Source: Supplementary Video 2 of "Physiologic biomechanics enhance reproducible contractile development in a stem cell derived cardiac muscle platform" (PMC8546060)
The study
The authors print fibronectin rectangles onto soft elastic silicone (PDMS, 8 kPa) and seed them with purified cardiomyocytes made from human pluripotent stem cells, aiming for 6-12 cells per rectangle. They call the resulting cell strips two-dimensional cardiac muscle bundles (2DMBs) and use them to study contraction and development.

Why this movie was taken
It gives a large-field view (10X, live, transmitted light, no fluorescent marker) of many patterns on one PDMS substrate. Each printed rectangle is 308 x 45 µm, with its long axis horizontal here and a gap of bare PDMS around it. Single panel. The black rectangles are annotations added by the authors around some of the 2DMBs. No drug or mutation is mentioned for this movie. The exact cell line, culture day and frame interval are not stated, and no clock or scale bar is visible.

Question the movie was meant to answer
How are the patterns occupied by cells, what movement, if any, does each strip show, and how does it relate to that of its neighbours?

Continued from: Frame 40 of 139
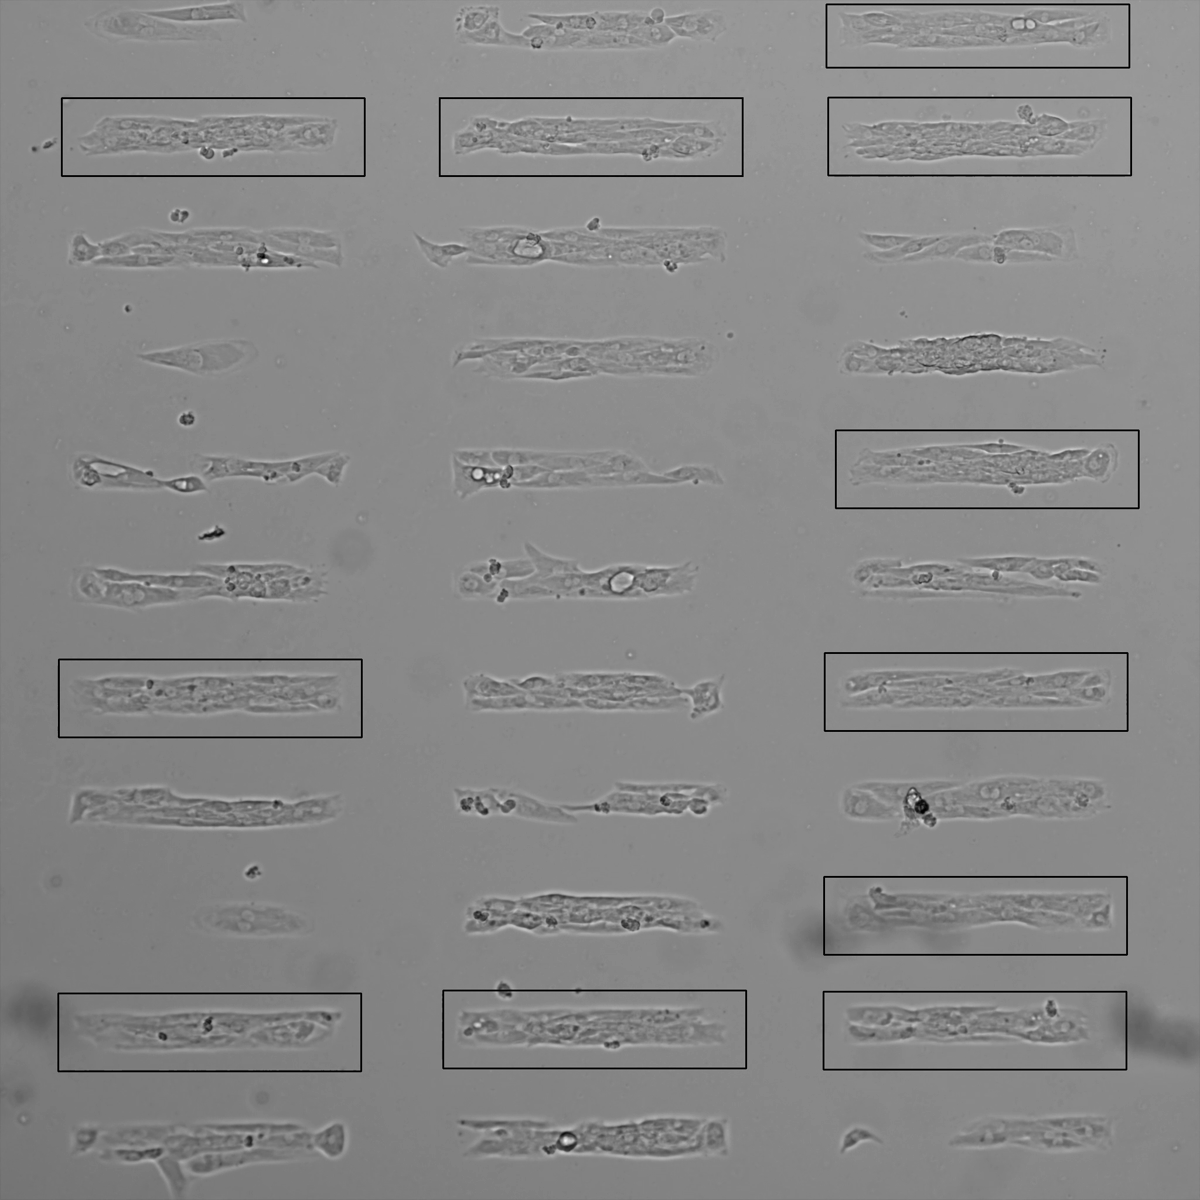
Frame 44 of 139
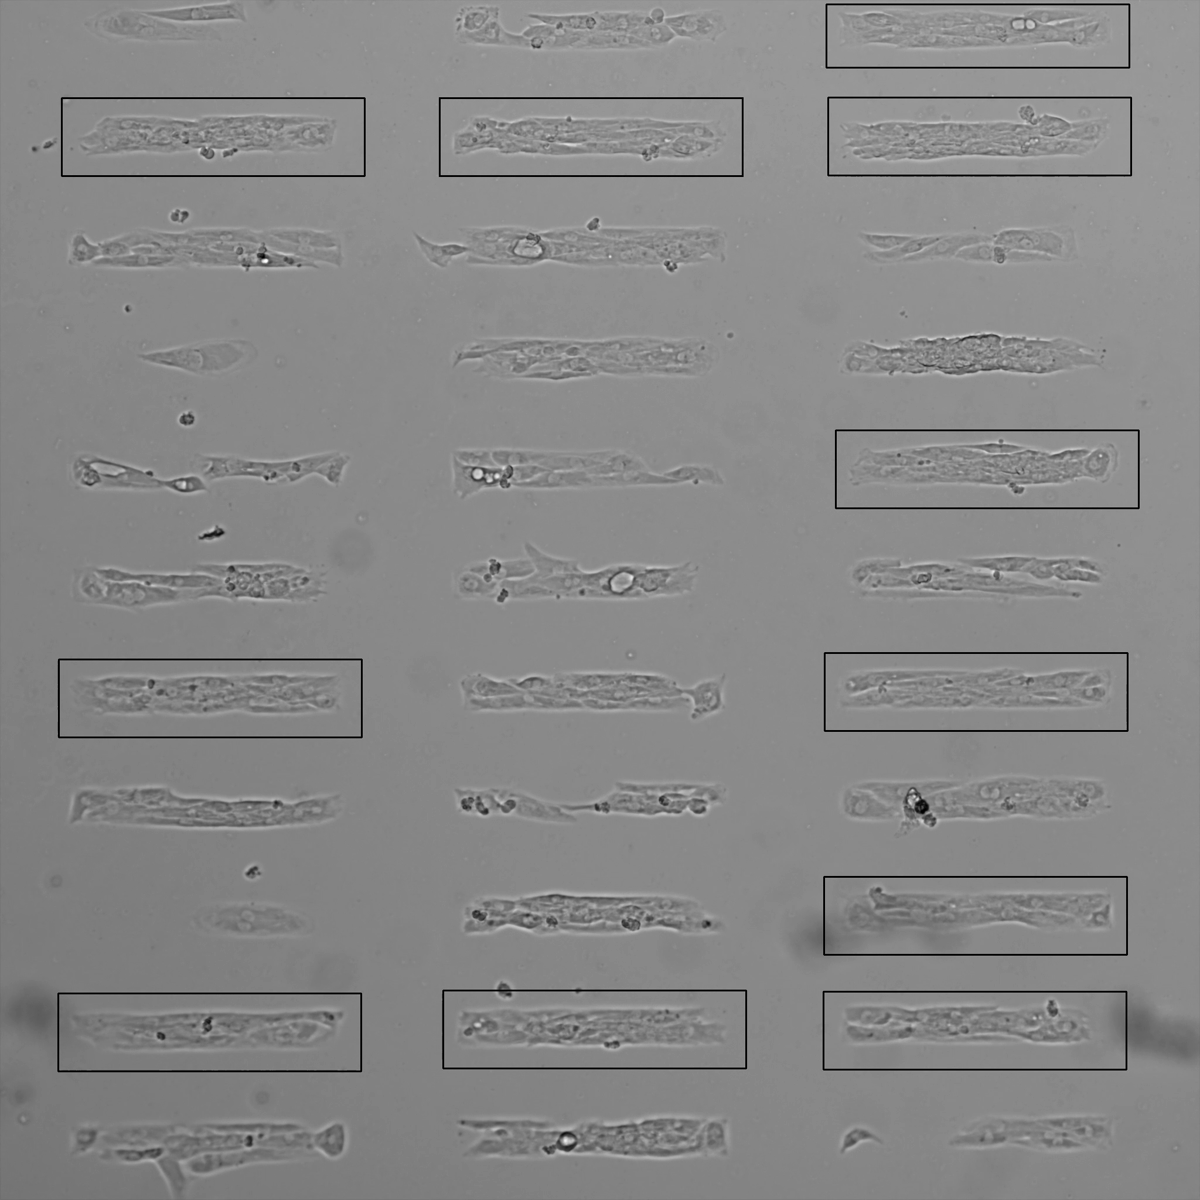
Relaxation and contraction run side by side. The crowded middle-column strip level with the lone cell lets both ends and their dark bodies drift outward, finishing its beat, and the left column's lower boxed strip re-extends faster. The right column's second and lowest boxed strips also return almost to rest. Such lengthening fits crossbridges detaching as calcium is cleared while the silicone recoils.

In the same few frames the upper left boxed strip and the densely packed right-column strip complete their shortening. The left column's mid-height boxed strip starts its own near frame 43, a dark body shifting inward with its ends, while the boxed strip below in that column relaxes, as independent pacing predicts. The two cell groups joined by a thin process begin a second contraction together, so the process probably conducts excitation between them.

The densely packed strip is still ruffled because it is at the height of this beat; the strips directly above and below it are at rest. The lone cell stays extended, between beats. Occupancy is unchanged.

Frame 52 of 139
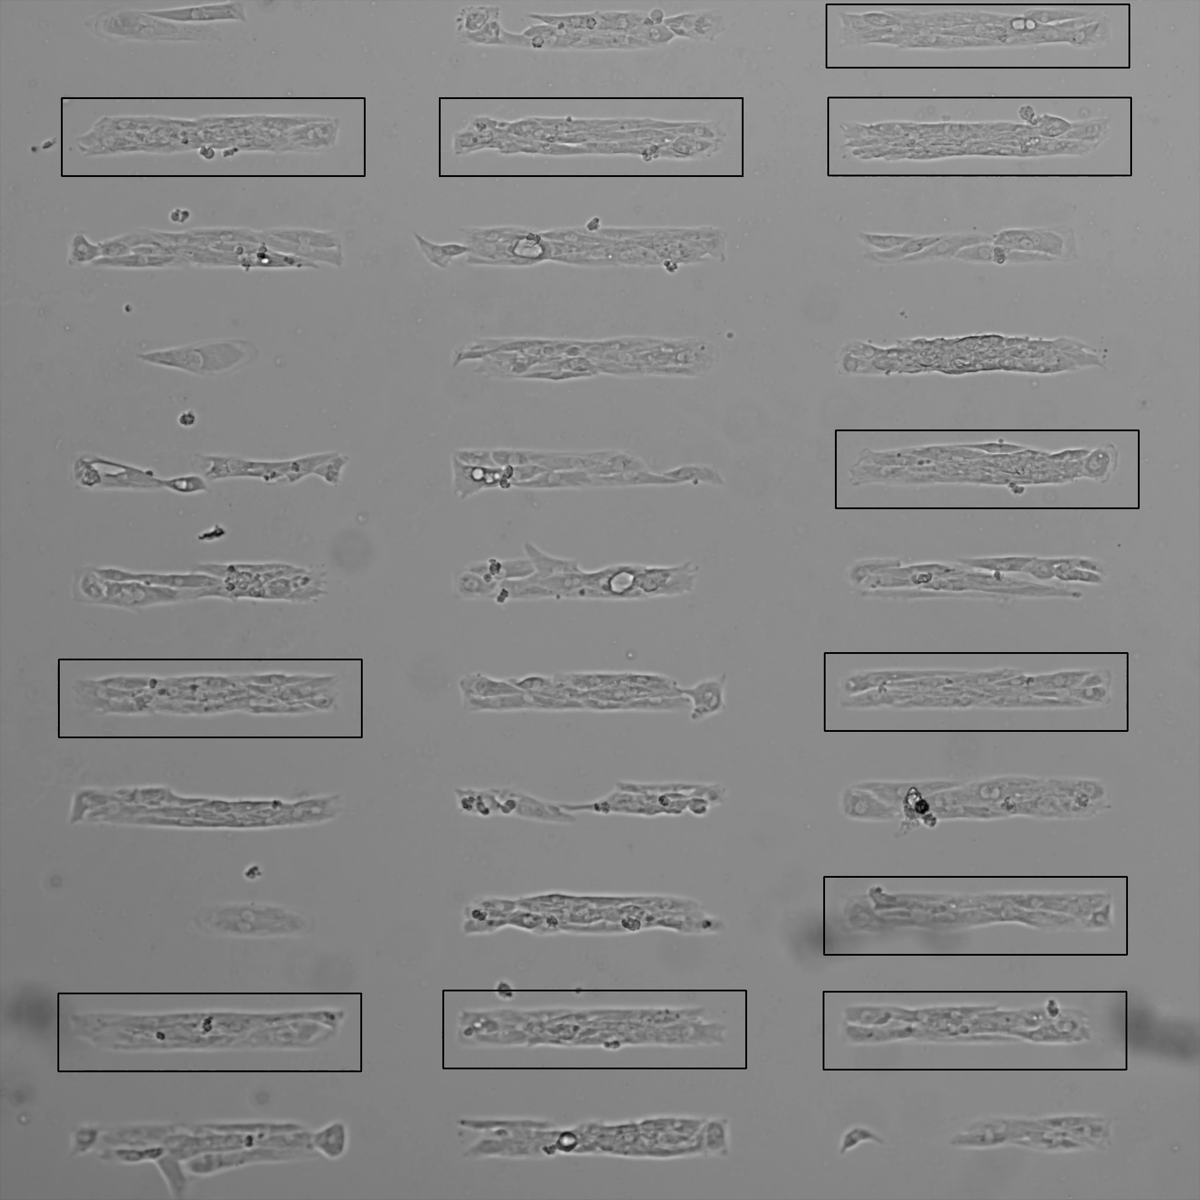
The densely packed right-column strip relaxes. It is at its shortest near frame 45, then both tips move outward and its notched margins flatten within about six frames, so that it is nearly at rest by the end. The release is about as quick as the shortening was, which fits prompt calcium removal and crossbridge detachment with the strained silicone and cell cortex driving the recoil. Smoothing together with re-extension shows that the ruffling was part of the beat rather than lasting damage. The boxed strip below it and the sparsely filled one above show no matching change.

In the upper left, the boxed strip that had shortened now lengthens at both ends. The left column's mid-height boxed strip instead completes most of its contraction, with its dark body and both ends drawn inward. The two groups joined by a thin process reach full shortening near frame 50 and begin to relax, each pulling in toward its own middle, so neither is simply dragged by the other. Opposite phases within one column again favour separate pacing. Occupancy is unchanged.

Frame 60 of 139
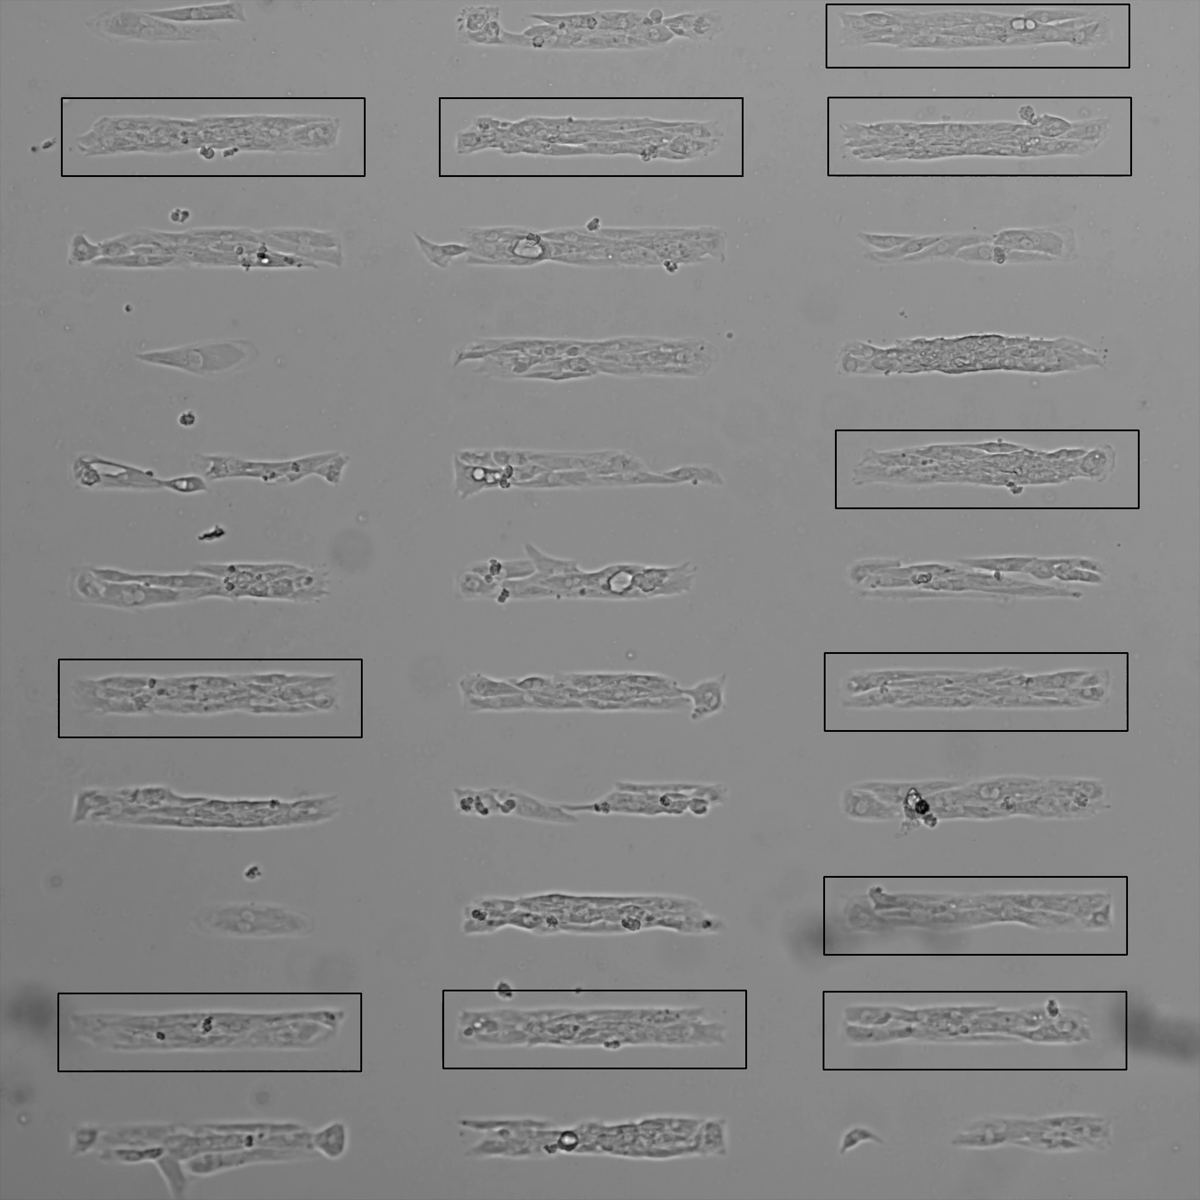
The boxed strip directly below the densely packed one in the right column contracts. From about frame 55 both ends draw inward, with the dark body on its lower edge carried along, and it is close to full shortening at the end. Its previous contraction began near frame 6, so one cycle takes about 49 frames. The densely packed strip above has just re-extended and stays long and smooth, so these neighbours are at opposite stages of their cycles.

In the left column, the unboxed strip below the mid-height boxed one shortens again at both ends, 38 frames after its previous start. Each strip returning to the same length between pulls is beating rather than adhesion creep, and the two rates differ. The boxed strip in the upper middle column also contracts clearly. The mid-height boxed strip in the left column meanwhile starts to relax, and the two groups joined by a thin process re-extend together. The lone cell stays extended, still between beats. Occupancy is unchanged.

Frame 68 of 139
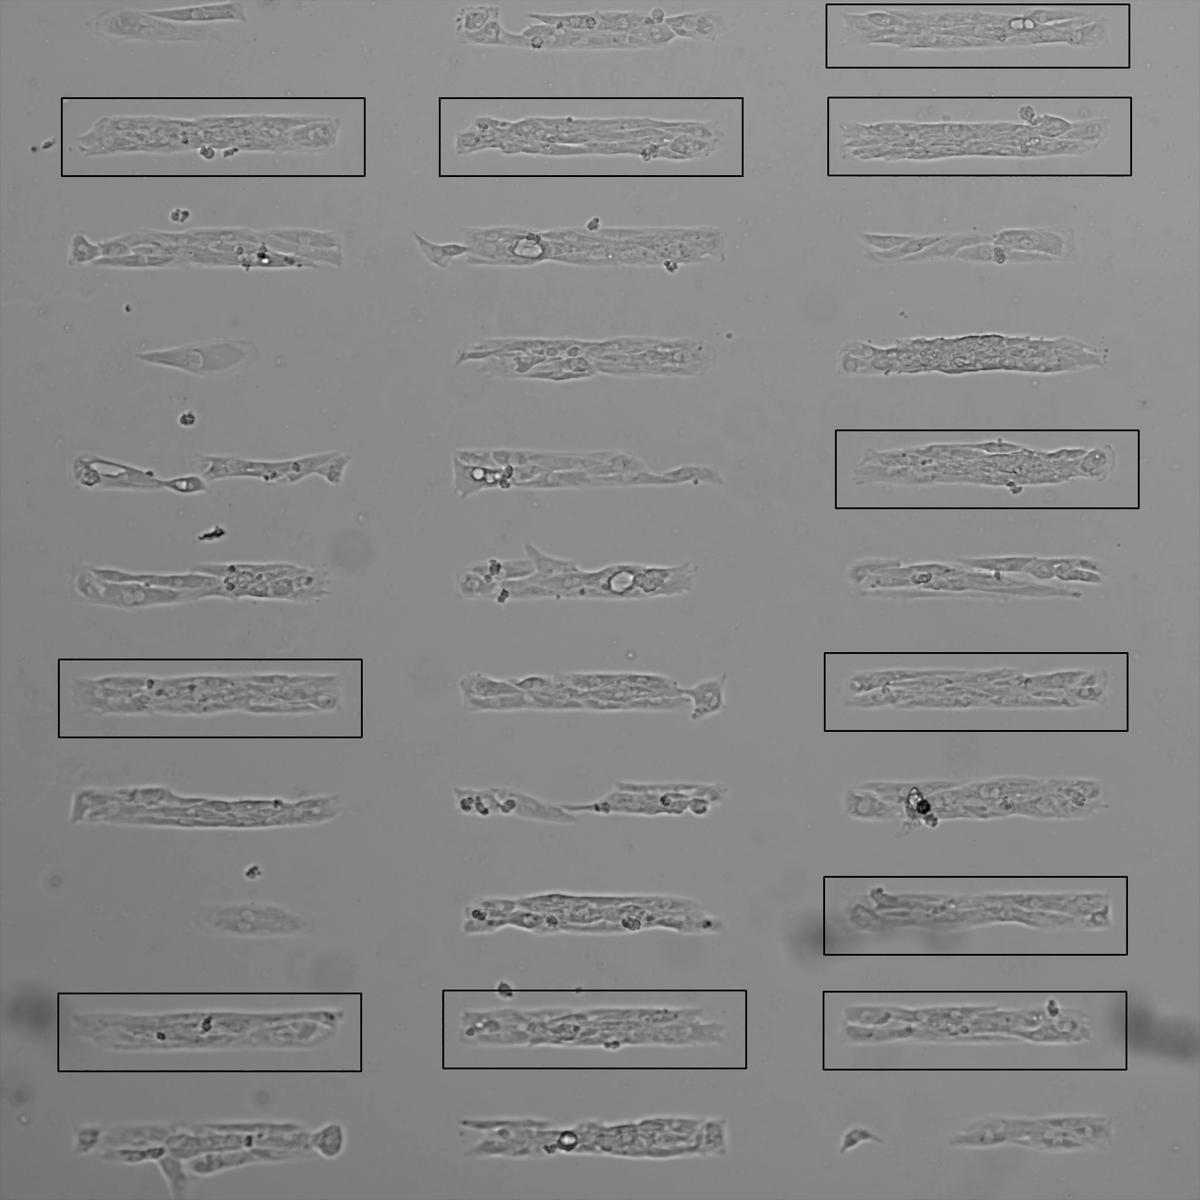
The unboxed muscle strip below the mid-height boxed one in the left column relaxes again. Both ends move outward, and the dark body on its upper edge is carried with the lengthening cells. It has now shortened and re-extended twice, 38 frames apart, which is repeated beating: crossbridges release as calcium is cleared, and the stretched silicone pulls the adhesions back to nearly the same place. Creeping or migrating cells would not reverse this way.

Other strips move oppositely. The upper middle strip level with the lone tapered cell draws in strongly at both ends, as do the top boxed strip in the right column, the mid-height boxed strip and the strip carrying the large dark clump. Mixed directions again fit separate pacing.

The boxed strip below the densely packed one holds its shortened state through most of the interval, with crossbridges still under load, while the densely packed strip stays long and smooth at rest. The two cell groups joined by a thin process are quiet together, after two shared beats that already suggest coupling. Occupancy is unchanged.

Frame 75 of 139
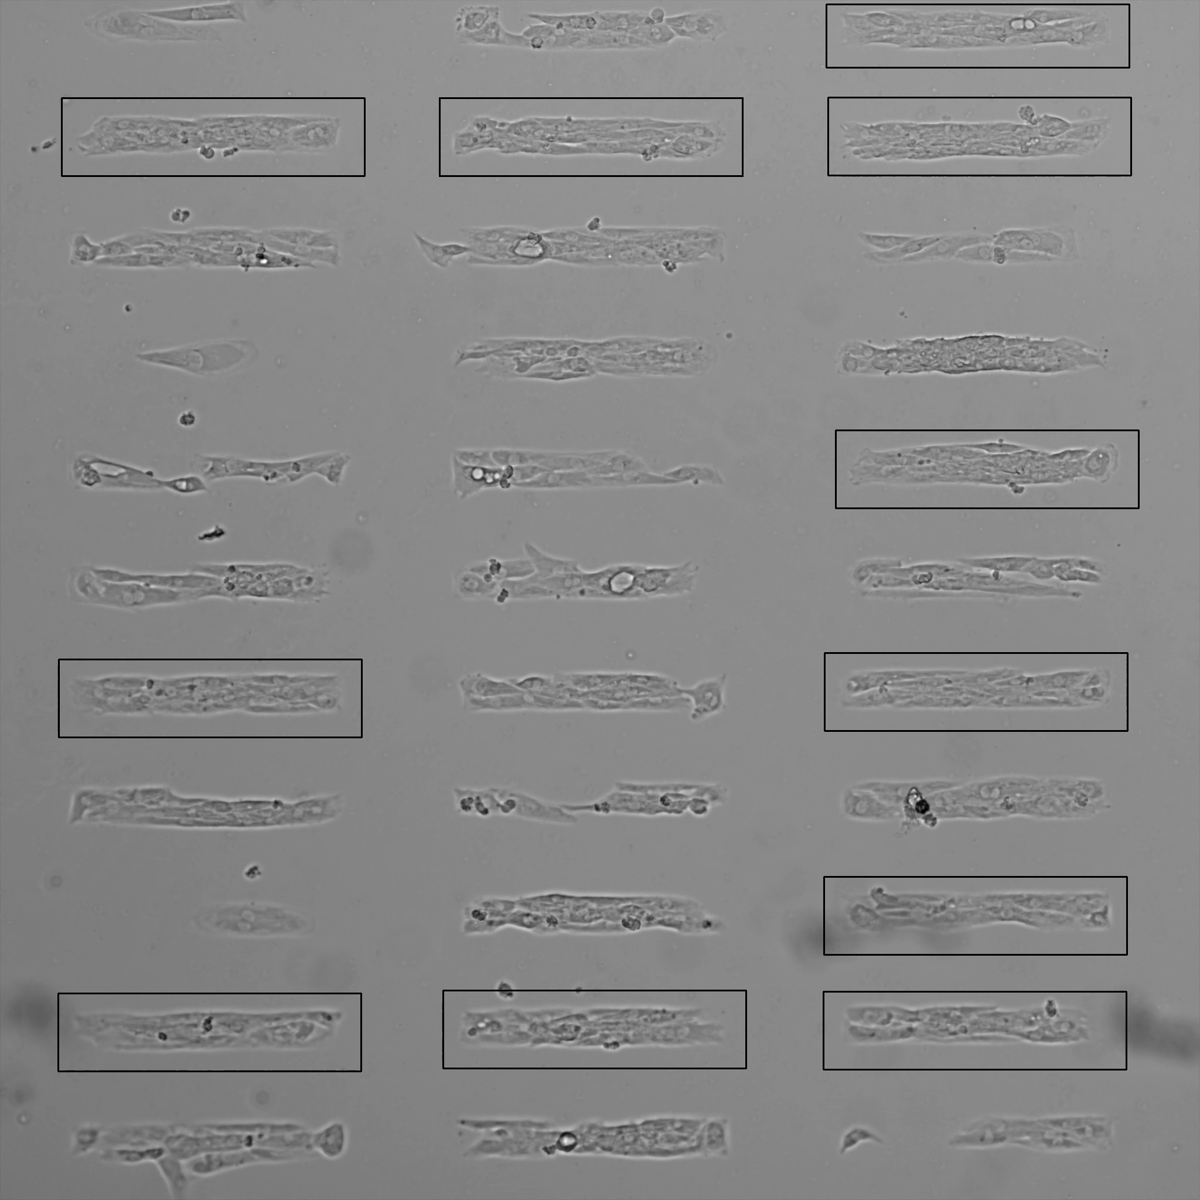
The boxed strip below the densely packed one in the right column relaxes, completing its second contraction. The rounded cell at one end moves outward while the opposite end extends, as expected when falling calcium releases crossbridges and the silicone recoils. The mid-height boxed strip two patterns down also re-extends, as does the strip with the large dark clump below it. The densely packed strip stays at rest, and the loosely filled one within this group begins to shorten from about frame 72. Three strips relaxing in one interval while another contracts between them is overlap in timing, not a shared signal.

Other strips also pull: the lower boxed strip in the left column draws its ends inward, the lowest boxed one in the right column shortens to most of its range, and the unboxed one below the upper left box starts a new contraction near frame 71 while that box stays long. The middle column's lower boxed strip nears full shortening. Mixed directions again favour separate pacing. Occupancy is unchanged.

